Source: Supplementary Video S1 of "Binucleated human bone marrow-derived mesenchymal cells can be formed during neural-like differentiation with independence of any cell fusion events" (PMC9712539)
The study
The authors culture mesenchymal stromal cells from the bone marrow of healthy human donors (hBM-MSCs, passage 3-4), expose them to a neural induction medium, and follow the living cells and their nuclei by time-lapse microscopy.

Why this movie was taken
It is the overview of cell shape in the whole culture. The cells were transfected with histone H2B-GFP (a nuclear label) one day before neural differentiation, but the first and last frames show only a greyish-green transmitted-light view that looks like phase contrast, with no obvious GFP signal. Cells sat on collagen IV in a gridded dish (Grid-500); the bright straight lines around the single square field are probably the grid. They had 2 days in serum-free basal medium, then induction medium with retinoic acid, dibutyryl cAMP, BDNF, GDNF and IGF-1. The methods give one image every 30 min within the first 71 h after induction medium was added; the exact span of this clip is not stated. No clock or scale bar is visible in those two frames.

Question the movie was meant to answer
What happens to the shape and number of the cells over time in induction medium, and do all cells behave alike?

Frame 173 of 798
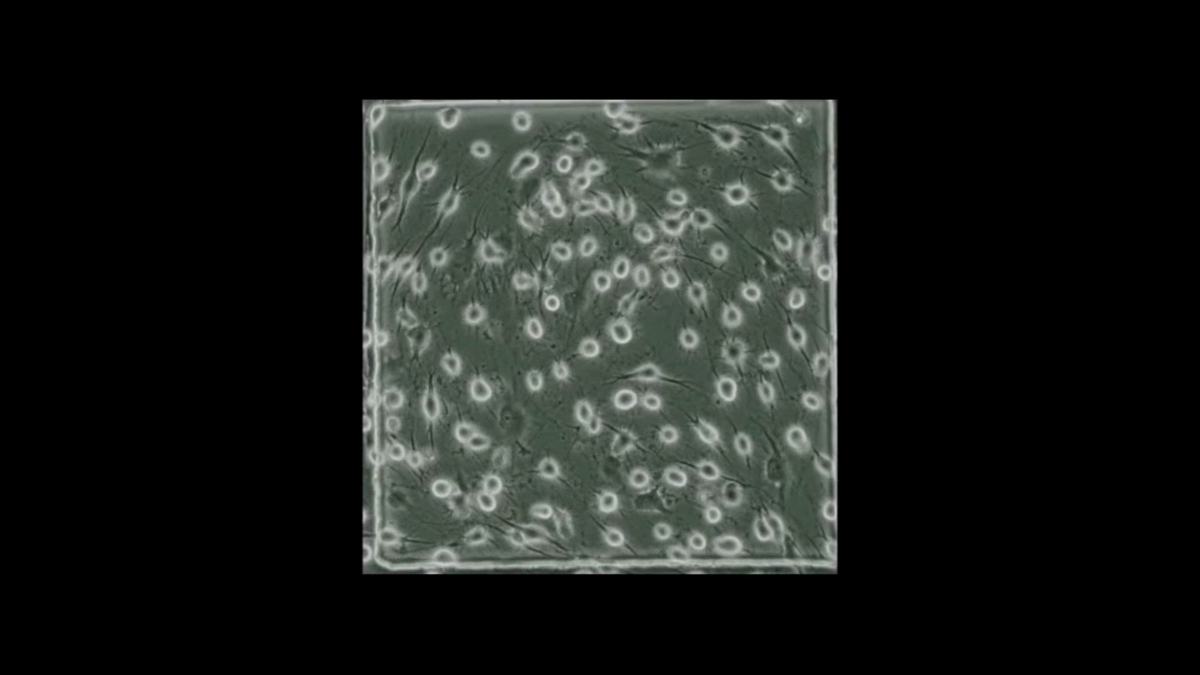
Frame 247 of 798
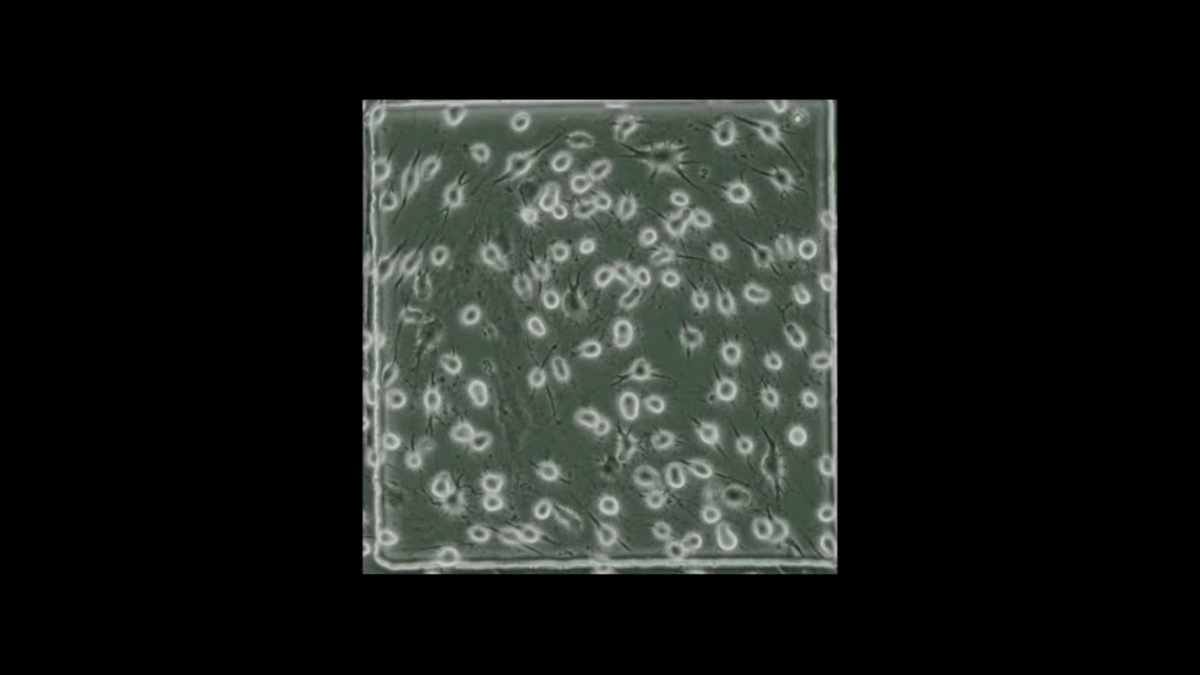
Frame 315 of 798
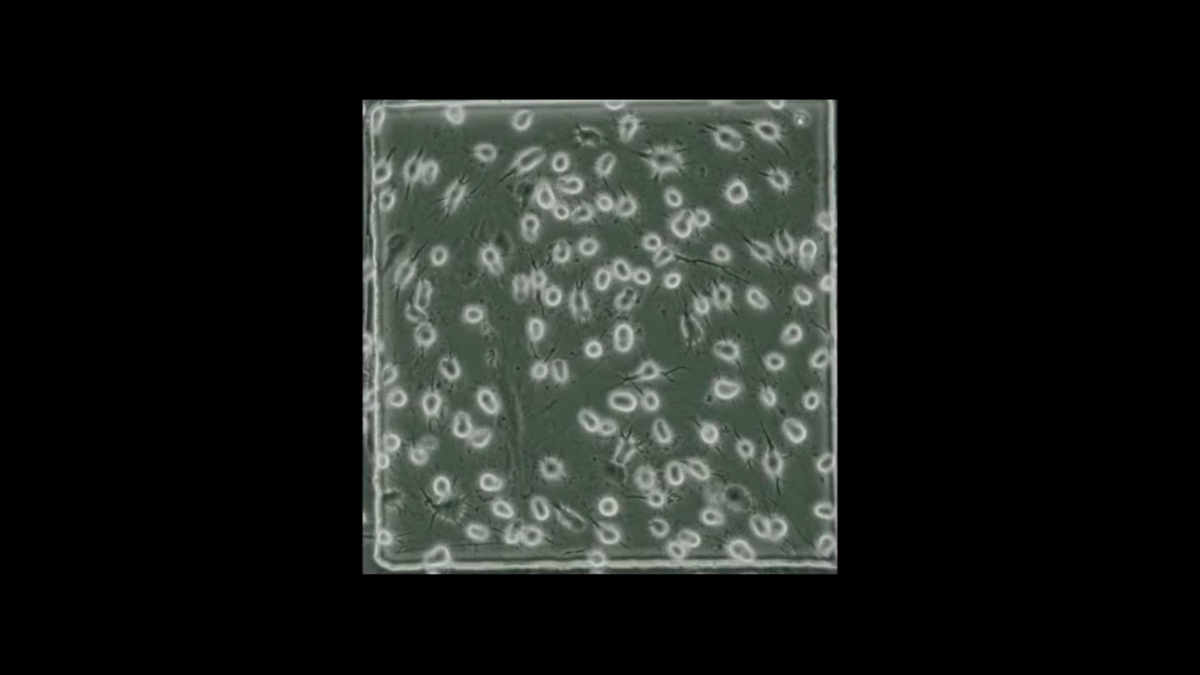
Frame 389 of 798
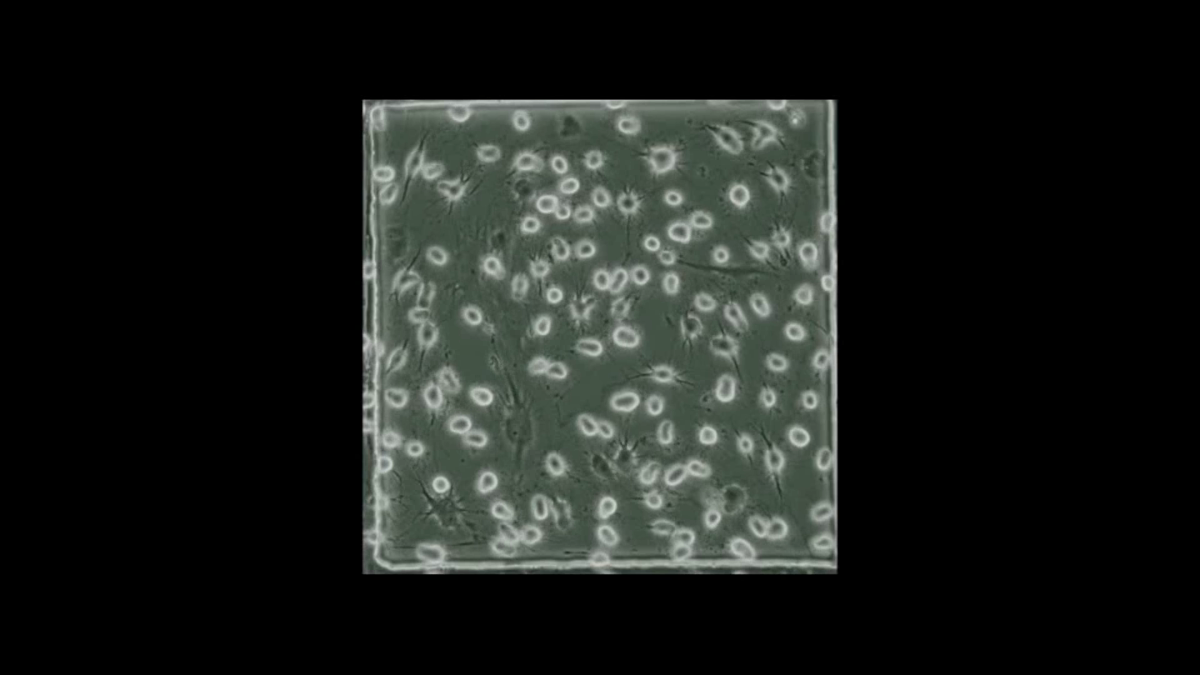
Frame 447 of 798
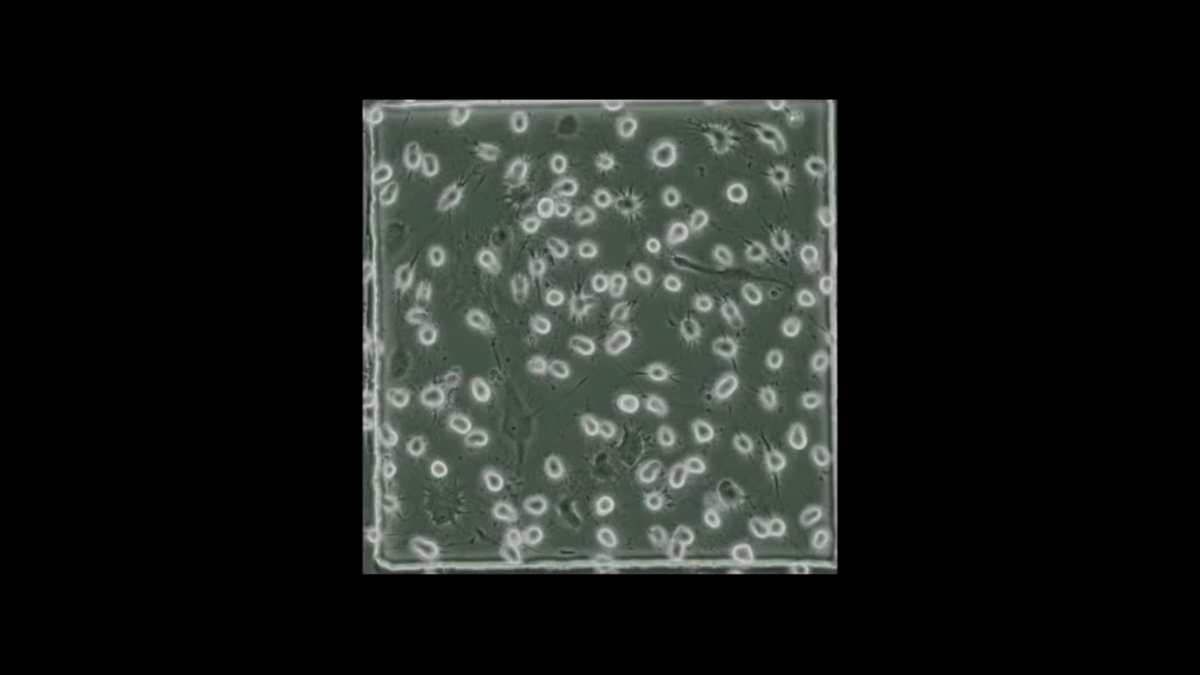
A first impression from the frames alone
A cell that lost its two arms and rounded up later rebuilds arms along roughly the same axis. Seen: this cell holds left and right arms from about frame 173, shortens them, and is round or oval from about 501 to 637 in nearly the same place. Side points return at about 660 to 683, and from about 706 to 797 it again carries spiky arms mainly to left and right. The notes followed the loss but not this return. Inference: rounding may not erase polarity. Residual strands, deposited matrix or an internal axis could guide the new arms, so a later neuron-like outline could partly replay the earlier one.

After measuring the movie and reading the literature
A rounded cell regrew arms along old axis
In one cell of one movie, a human bone-marrow cell in nerve-inducing medium drew in its left and right arms, stayed round for about 10 hours, and put out new arms along nearly the same line, but with only one clean case chance, guidance by the dish surface and cell memory cannot be told apart.

First, what is missing. The claim that rounding spares polarity needs many cells that lose and regain arms, and a test that separates cell from substrate. The first was tried and did not work: of 14 other candidate events in this field, none was a clean two-armed case. The second cannot be run on these movies. What follows concerns one cell.

That cell is real and is the same cell throughout. The clip holds about 96 distinct images, about 30 min apart by Methods and by the +48 h end of Fig. 1. It was followed through every image from #20, with steps of at most 6 px and little net travel.

It begins as a flat cell lying left to right, and contracts leaving two tails. Its first arms are therefore made by retraction, not outgrowth. They shorten, the arm signal stays near zero for about 10 h, and then rises to 0.7-2.2. The axis was -9 to +6 degrees before, undefined while round, and -9 to -4 degrees after. The match of individual arms is good with mean profiles (r = 0.85) but fails with median images. So the axis returned; a replay of the same arms is not shown. Small wisps during the round phase also mean that full loss of attachment is not shown.

The cause is untested. Agreement within 10 degrees of one axis arises about one time in nine by chance, and this cell was chosen because it matched. A substrate or residual-strand cue seems likeliest. In S5 one cell by the grid wall rounds but keeps a thin tail for about 22 h, which later thickens in place, though the wall may guide it. Against this, no strand on the arm line was resolved in the target while round. In S4 one cell re-extends along the direction of the surrounding texture, while its measured first axis differs by about 10-30 degrees. In S5 the featured cell's arm axis shifts by about 23 degrees across a flat state and by a further 30-40 degrees while armed, so no fixed inner axis is seen there.

The paper reports round cells growing neurites and repeated switching, but not this loss and return or its direction. The nearest known result is memory of shape through retraction fibres in mitotic rounding; footprint memory in migration is also known, and fibre tips can slide in non-mitotic rounding. What is left is one modest case in a non-dividing stromal cell over hours. Displacing round cells, or imaging membrane and adhesions through the round phase, would decide it.

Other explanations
1. Chance or general local alignment (about 28%). For: n = 1, picked after the fact because it matched; agreement within 10 degrees of a given axis arises about 11% of the time by chance; in S4 the arms (39-56 degrees) share the background direction (41-44). Against: both sides came back close to former angles.
2. Axis stored inside the cell (about 8%). For: no strand resolved while round. Against: nothing separates it from the substrate, since the cell never moved away. The featured S5 cell has arm axes of 91 (#88), 78 (#94), 55 (#112, after a flat state) and 16-25 degrees (#126-130): a change of about 23 degrees across the flat state, and a further 30-40 degrees while it still had arms. So its axis is not fixed, though the flat state alone did not erase it.
3. A different cell moved in (<2%): excluded by tracking.
4. Drift, focus or compression artefact (<2%): drift under 1 px; arms persist over many distinct images.
5. Floating debris or a neighbour triggers the arms: debris is near from frame 679, but the lower-right strand is present at 671. At most a contributor.

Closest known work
Nearest: PMC7614879 (opened): retraction fibres and adhesions kept in mitotic rounding act as a memory of shape, and daughters respread along them. Same: rounding, then return to an old footprint. Differs: dividing epithelial cells, minutes not hours.
PMC8257581 (opened): migrating cells leave long-lived footprints that bias later polarity. Differs: migration on micropatterns, no rounding.
PMC10165398 (opened): non-mitotic rounding leaves retraction fibres whose tips slide, a reason such memory may be weaker here.
PMC8187441 and PMC10848534 (passages opened): same group; round then neurites, repeated switching; no axis return in the passages read.
PMC10431708 (abstract only): fibroblast tracks as spatial memory for cancer cells. PMC6890775 (abstract only): neurite regrowth after light-induced retraction.
Left as new: one non-dividing stromal cell whose arms return on the old axis after about 10 h round.

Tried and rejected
Early ridge measures mixed in halos and neighbours, failed to track the target or gave wrong ridge directions; replaced in a check.
Population test in S1: 10-14 candidate events per setting, target included. Own before/after correlation beat other-cell pairing at p = 0.037, 0.004 and 0.046. The median axis change was 30, 14 and 30 degrees against about 40 for other pairs, and in polarised pairs two changed by 46 and 60 degrees. Not used as evidence: in the 14 other events viewed most are neighbour strands or grid edges (t8, t11 twice, t13, t109, t111), a non-round streak (t112), arms never fully lost (t57), degeneration or flattening (t116), or short spicules or unclear (t4, t41, t71, t103, t135). Two candidates of the third setting (t49, t56; axis changes 36 and 71) were not viewed. Foreign strands that persist would inflate the correlation, so the test neither supports nor refutes axis return.
S4: the marked cell starts as a diagonal spindle, rounds, moves about 80 px or more, then sends arms at 39-56 degrees. Its first axis looks similar by eye but measured 62-72 (coherence about 0.26), and background texture is at 41-44. Not a clean repeat.

